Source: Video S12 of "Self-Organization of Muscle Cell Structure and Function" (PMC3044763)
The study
The authors grow neonatal rat ventricular myocytes on adhesive islands of set shapes (square, triangle, circle) and compare their internal structure and contraction with a computer model.

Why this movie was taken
It is the circular case of the substrate measurements. One spontaneously beating myocyte sits on a circular fibronectin island on a soft polyacrylamide gel (about 3 kPa) with embedded 0.2 µm fluorescent beads, after about 72 h in culture, at 37°C. The beads were imaged under the cell. What is shown is a computed map, not the raw image: white arrows are bead displacements on a regular grid (described as frame to frame; beads were not traced individually), and colour is displacement magnitude (blue low, red high, 0 to about 1.1 µm). The magenta line is not explained; it is presumably the cell outline. Printed clock 0 to 480 ms, apparently about 40 ms per distinct frame (the methods give 28.1 Hz). Scale bar 10 µm.

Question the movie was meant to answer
How does the gel under and around a beating circular myocyte move over time, where, in which direction and by how much?

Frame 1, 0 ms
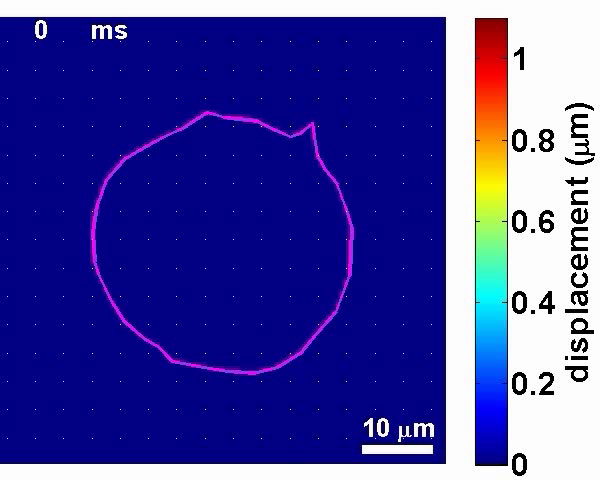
A single neonatal rat heart muscle cell rests between beats, or at least moves too little to shift the gel at the moment its clock starts. It grips a round fibronectin island, presumably through integrin adhesions that tie its myofibrils to the soft gel. The traced outline is about 36 µm across and nearly circular, with two small points on one side where the cell may be anchored slightly differently. A transmitted-light movie from the same study shows a myocyte with this same outline, so the line marks the cell edge.

In cardiac myocytes generally, each spontaneous action potential lets calcium in and triggers more release from the sarcoplasmic reticulum. Calcium binding to troponin frees actin for myosin, the sarcomeres shorten, and calcium reuptake then relaxes them. Here the gel acts as a spring: adhesions should drag it inward during contraction, and its elasticity should return it. A circle has no corners to bias myofibril alignment, so the experiment asks whether this cell pulls evenly around its rim or along an axis of its own.

The map reads zero under and around the cell, and every arrow is only a dot. That does not prove the cell is slack: the map reports movement from one image to the next, so steady resting tension does not show.

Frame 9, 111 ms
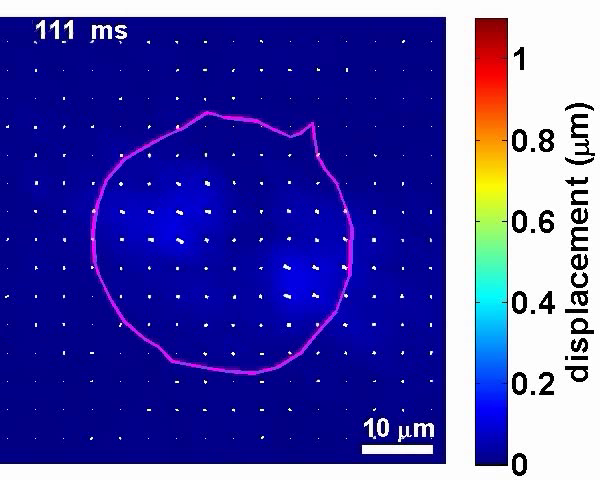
The myocyte is beginning to contract, and the first pull already has an axis. By 74 ms the gel under it shifts faintly, by about 0.05 µm, in two patches on opposite sides of the cell's middle, and by 111 ms both have strengthened to roughly 0.1 µm. The short arrows there lie close to the line joining the patches and point toward the middle from both sides. The gel between them, and under the pointed side and the side opposite it, moves much less.

Two patches drawn toward a quieter middle fit sarcomeres shortening between two anchored regions, with the opposing pulls balancing. Probably rising calcium is recruiting cross-bridges in myofibrils that favour this axis even though the island is round. Uneven adhesion could give a similar pattern. Both patches lie inside the rim, so adhesions beneath the cell body may carry much of this early load, though the smoothed map cannot place them precisely.

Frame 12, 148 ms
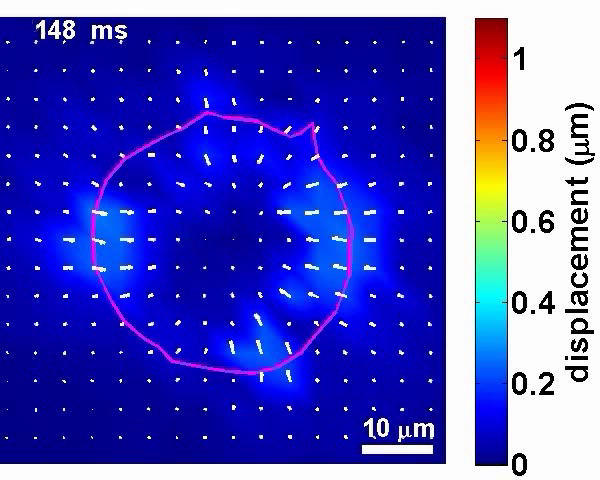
The myocyte is now contracting hard and pulling its rim inward from several sides. In one step of about 37 ms, peak gel displacement rises from roughly 0.1 to 0.25 µm. Arrows around the whole cell now point toward its middle, while the centre barely moves because opposing pulls cancel there.

Two opposite flanks carry the largest movement, a third site opposite the pointed side nearly matches them, and the pointed side joins more weakly. This weakens my earlier suggestions of a single axis and of load mainly beneath the cell body: the strongest movement now lies near or across the rim, and the early inner patches have faded. Probably calcium has activated myofibrils running in several directions, with their tension reaching the gel through peripheral adhesions. The uneven lobes could reflect either myofibril alignment or clustered adhesions. The gel also moves several micrometres beyond the cell, as expected when an elastic sheet is dragged from its attachment sites.

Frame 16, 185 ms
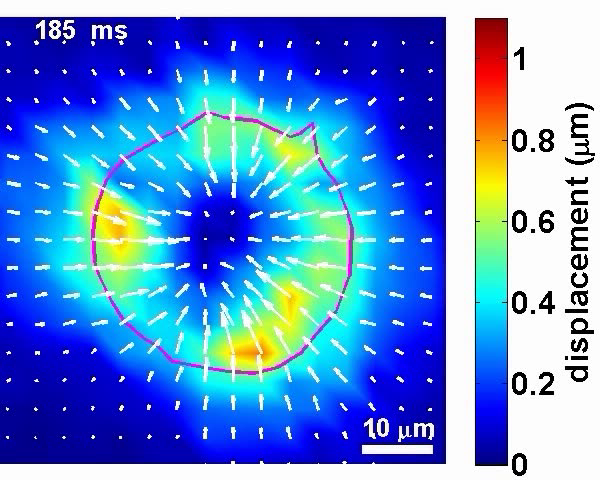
The myocyte is now in the fast phase of its contraction, pulling inward around its whole circumference. Within about 37 ms, peak gel displacement jumps from about 0.25 to about 0.8 µm. Arrows from every side converge on a still zone slightly off-centre, where opposing pulls probably cancel. Such a steep rise fits calcium recruiting many cross-bridges almost together across myofibrils of several orientations.

The displaced gel forms a ring mostly just inside the rim, consistent with peripheral adhesions carrying much of the load. The pull remains uneven: one flank and the region opposite the pointed side move most, the pointed corner has joined at roughly 0.7 µm, and two arcs lag. The opposite flank, formerly among the strongest, reaches only about 0.55 µm. Averaged over the two axes, the gel now moves as much across the flank line as along it, so the flanks no longer dominate in this step. Unequal myofibril bundles or adhesions could explain the remaining lobes.

In this step alone, the gel between the flanks shortens by about 4%, on top of the smaller earlier steps.

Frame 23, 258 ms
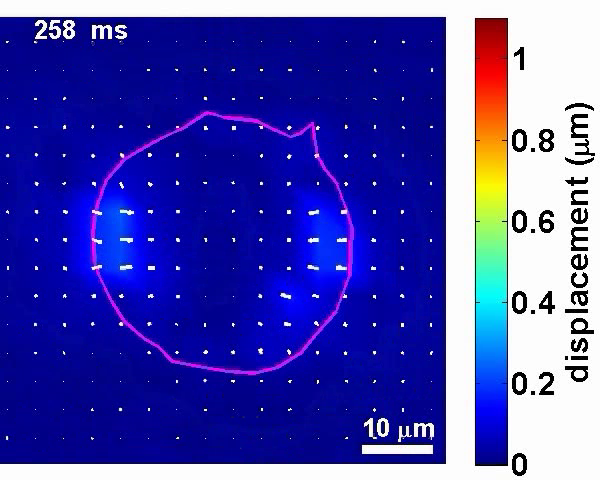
The myocyte's shortening slows as it nears its most contracted state. Peak inward movement per step drops from about 0.8 µm to 0.55 µm by 221 ms, then to roughly 0.2 µm by 258 ms, and the arrows still point inward throughout. Because the map shows movement since the previous image, a fading map means the cell is still shortening, only more slowly.

The slowing is uneven. The pointed side and the region opposite it stop first, stretching the still zone at right angles to the line joining the flanks. Only two flank patches clearly remain, with a fainter trace beside one. They lie roughly along the axis where movement began, turned from it by 10 to 20 degrees, so the flank bias returns once the whole-rim pull subsides. Probably myofibrils spanning the flanks engage first and stay active longest, though firmer adhesions there could also explain it.

Adding the steps at fixed sites, the gel has now moved in by about 1.7 and 1.4 µm at the two flanks, 1.5 µm opposite the pointed side and 1.0 µm on the pointed side. That is about 11% shortening along the flank axis and 7-8% across it, so the round cell contracts unequally. Force is probably near its peak, with the stretched gel almost balancing the active cross-bridges.

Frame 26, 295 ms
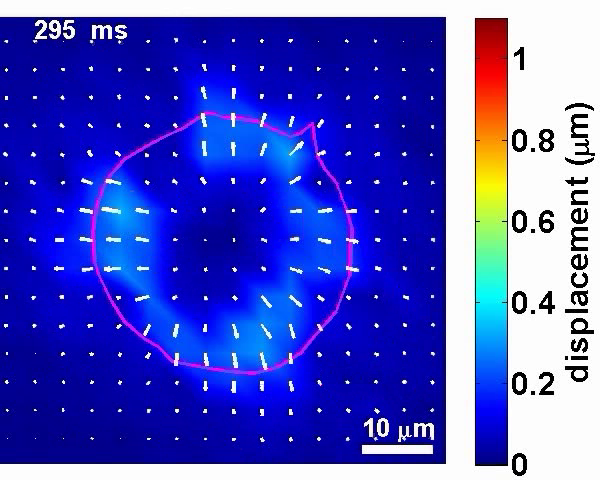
The myocyte has started to relax. At 258 ms the flank arrows still pointed inward, but by 295 ms arrows all around the cell point outward, with peak movement of about 0.3 µm. The turnaround therefore fell between these two images, so this step's net movement may understate the first recoil.

Probably calcium is being pumped back into the sarcoplasmic reticulum and cross-bridges are detaching faster than they form, so the stretched gel and the cell's own elastic elements re-lengthen the myofibrils. The outward ring lies mostly just inside the rim, where the inward pull was strong, suggesting the same adhesions carry the recoil. One arc between a flank and the pointed side lags. The flanks, last to stop shortening, reverse within one step and now move no faster than the gel across their axis, so release looks fairly synchronous.

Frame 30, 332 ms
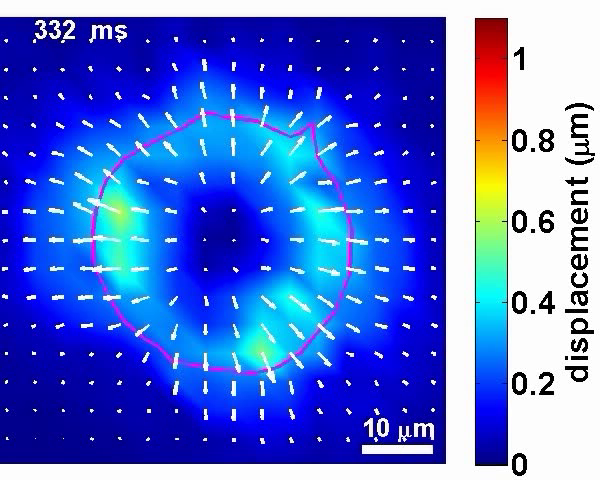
The myocyte is now relaxing quickly, and the gel is pushing out around its whole rim. In one step of about 37 ms, peak outward movement doubles from roughly 0.3 to nearly 0.6 µm, or about 15 µm/s, still below the 0.8 µm inward step at 185 ms. A released spring would recoil fastest at first, so this acceleration suggests attached cross-bridges were still braking the gel at 295 ms and are now letting go as calcium falls. Alternatively, the turnaround came partway through the earlier step, making its net movement small.

The lagging arc between a flank and the pointed side has joined, closing the ring, so release was staggered by no more than about one step there. One flank and the region opposite the pointed side recoil most, a pairing like that during the strong pull. Probably the most heavily loaded adhesions return furthest. The still zone remains slightly off-centre, and gel several micrometres beyond the cell now follows outward, as expected of an elastic sheet.

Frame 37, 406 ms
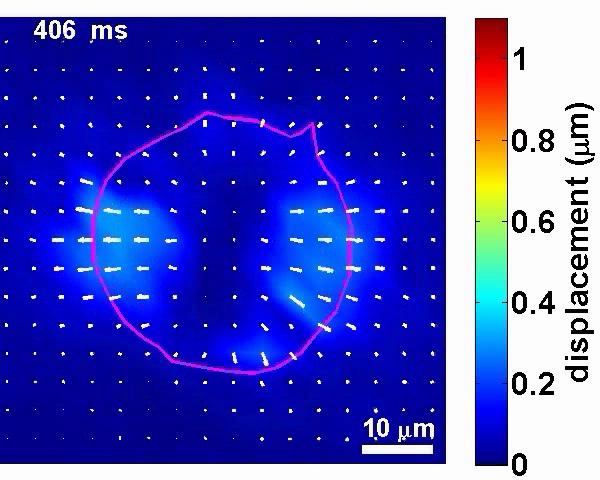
The myocyte is finishing its relaxation, and the gel recoil slows as the stored strain runs out. Peak outward movement per step falls from nearly 0.6 µm to about 0.4 µm at 369 ms, then 0.3 µm at 406 ms, as expected of a damped spring nearing its resting position while the last cross-bridges detach.

The finish is uneven. An arc between one flank and the pointed side quiets first, then the pointed side nearly stops, and the region opposite it keeps only a weak outward trace. Both flanks still move apart, stretching the still zone at right angles to their axis, as it was late in shortening. So release began almost together but does not end together.

The flank axis moved first, shortened longest and now re-lengthens last, which strengthens the case for a favoured myofibril direction despite the round island. Probably tension decays later there, though flanks drawn further in would also take longer to return.

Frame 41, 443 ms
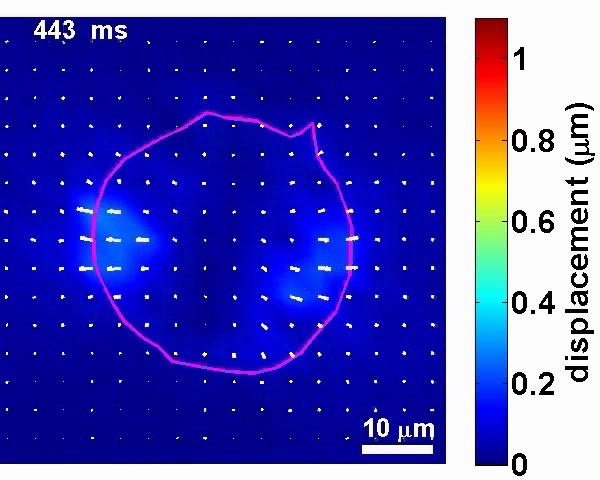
The myocyte is in the slow tail of its relaxation, and almost only the two flanks are still giving back length. Peak movement per step falls from about 0.3 to 0.25 µm. The region opposite the pointed side has gone nearly quiet, and the remaining short arrows continue the earlier outward pattern along the flank axis. One flank moves slightly more than its partner, about 0.25 against 0.20 µm, which is a small difference.

Since 332 ms the peak step has shrunk by roughly a fifth to a third each time, while movement averaged around the rim has fallen faster, by about two fifths in each of the last two steps, because the slow recoil is confined to the flanks. Polyacrylamide is nearly elastic [PMC7334032] and would recoil almost at once if freed, so the cell probably sets this pace, through falling calcium, lingering cross-bridges and its own viscosity. That refines my damped-spring picture: the damping is likely mostly cellular.

Adding the steps at fixed sites, the flanks have given back about 1.6 of 1.7 µm and 1.3 of 1.4 µm, and the region opposite the pointed side about 1.4 of 1.5 µm. The cell is therefore close to its starting length. The flank myofibrils may relax more slowly, or simply have further to return.

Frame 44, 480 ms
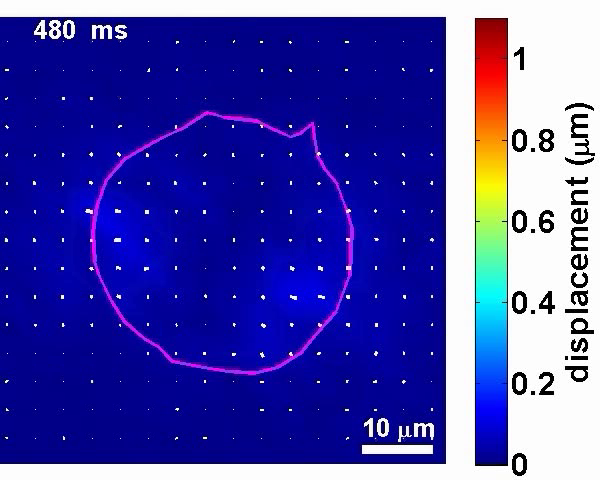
The myocyte has almost come to rest, ending one beat. Peak gel movement falls from about 0.25 to about 0.1 µm in this step, leaving only faint, equally weak outward traces at the two flanks. Because these are step-to-step movements, a quiet map means the cell has stopped changing length. It has also come back to where it began: added up site by site, outward movement matches inward movement to within about 0.1 µm at the flanks and on the sides between them. Resting tension would stay invisible.

This drop of more than half is steeper than the earlier steps of the tail, so the peak movement does not follow one constant decay. Probably the last calcium-activated cross-bridges have detached and little stored strain remains.

Visible shortening and re-lengthening each took roughly 0.2 s, with a faster peak inward. The whole rim joined the strong pull, but the flank axis led and finished the beat, suggesting a favoured myofibril direction despite the round island, although uneven adhesion remains possible.

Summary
A heart muscle cell works against the gel as a motor against a spring: sarcomeres shorten, adhesions drag the gel inward, and elastic recoil helps re-lengthen the cell as tension falls. Calcium presumably drives this cycle, but it was not imaged.

The movie shows about one beat. Two opposite flanks moved faintly inward from 74 ms, and by 148 ms the whole rim was being drawn in, unevenly. At 185 ms the whole circumference converged on a still, slightly off-centre zone, moving up to about 0.8 µm in one step. Shortening then slowed, persisting longest at the flanks until about 258 ms, when the cell was near its shortest. By 295 ms the gel was moving outward, with recoil fastest at 332 ms (nearly 0.6 µm per step). The flanks were still moving apart at 406 ms, little movement remained at 480 ms, and the last map, at 517 ms, is blank. These are step-to-step movements, so quiet means unchanging length, not absence of tension.

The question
Largely answered for this beat. The gel moves toward the cell's middle (74-258 ms), then outward (295-480 ms). Most movement lies at or just inside the rim and fades over about 10 µm beyond it; the centre stays nearly still. The 185 ms frame best shows whole-rim pull, 332 ms whole-rim recoil, and 258 and 406 ms the flank bias. Adding the steps at fixed sites gives an excursion of about 1.7 and 1.4 µm at the flanks, 1.5 µm opposite the pointed side and 1.0 µm on the pointed side, with outward totals matching inward ones within about 0.1 µm there. That is about 11% shortening along the flank axis and 7-8% across it. A transmitted-light movie of a myocyte with the same outline agrees, at about 12-13% and 8-9%. One beat, no force map and no second circular cell leave repeatability and generality open.

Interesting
1. The flank axis moves first, stops last and shortens most despite the round island. The cell may have a favoured myofibril direction; in the study's own simulation of a circular cell, fibres line up across one diameter and adhesions gather at its two ends. Uneven adhesion alone could mimic it. Timing is clear here, cause uncertain. Test by imaging α-actinin and vinculin in the same cell over many beats.

2. Gel across the flank axis also moves inward, and at 185 ms it moves as much as gel along it. Squeezing a nearly incompressible gel between the flanks should tend to bulge it outward there, so a second, briefer set of myofibrils probably pulls actively. Moderately sure. Test with traction reconstruction, and by laser-cutting flank-directed bundles.

3. Recoil speeds up between 295 and 332 ms, then slows. Lingering cross-bridges may brake the gel, so the cell sets the pace; isolated myofibrils likewise relax in a slow phase, attributed to cross-bridge detachment, and then a fast one [PMC7932984]. Tentative, because reversal may have occurred partway through a step. Test with faster imaging alongside a calcium reporter, and by slowing calcium reuptake with low-dose thapsigargin.

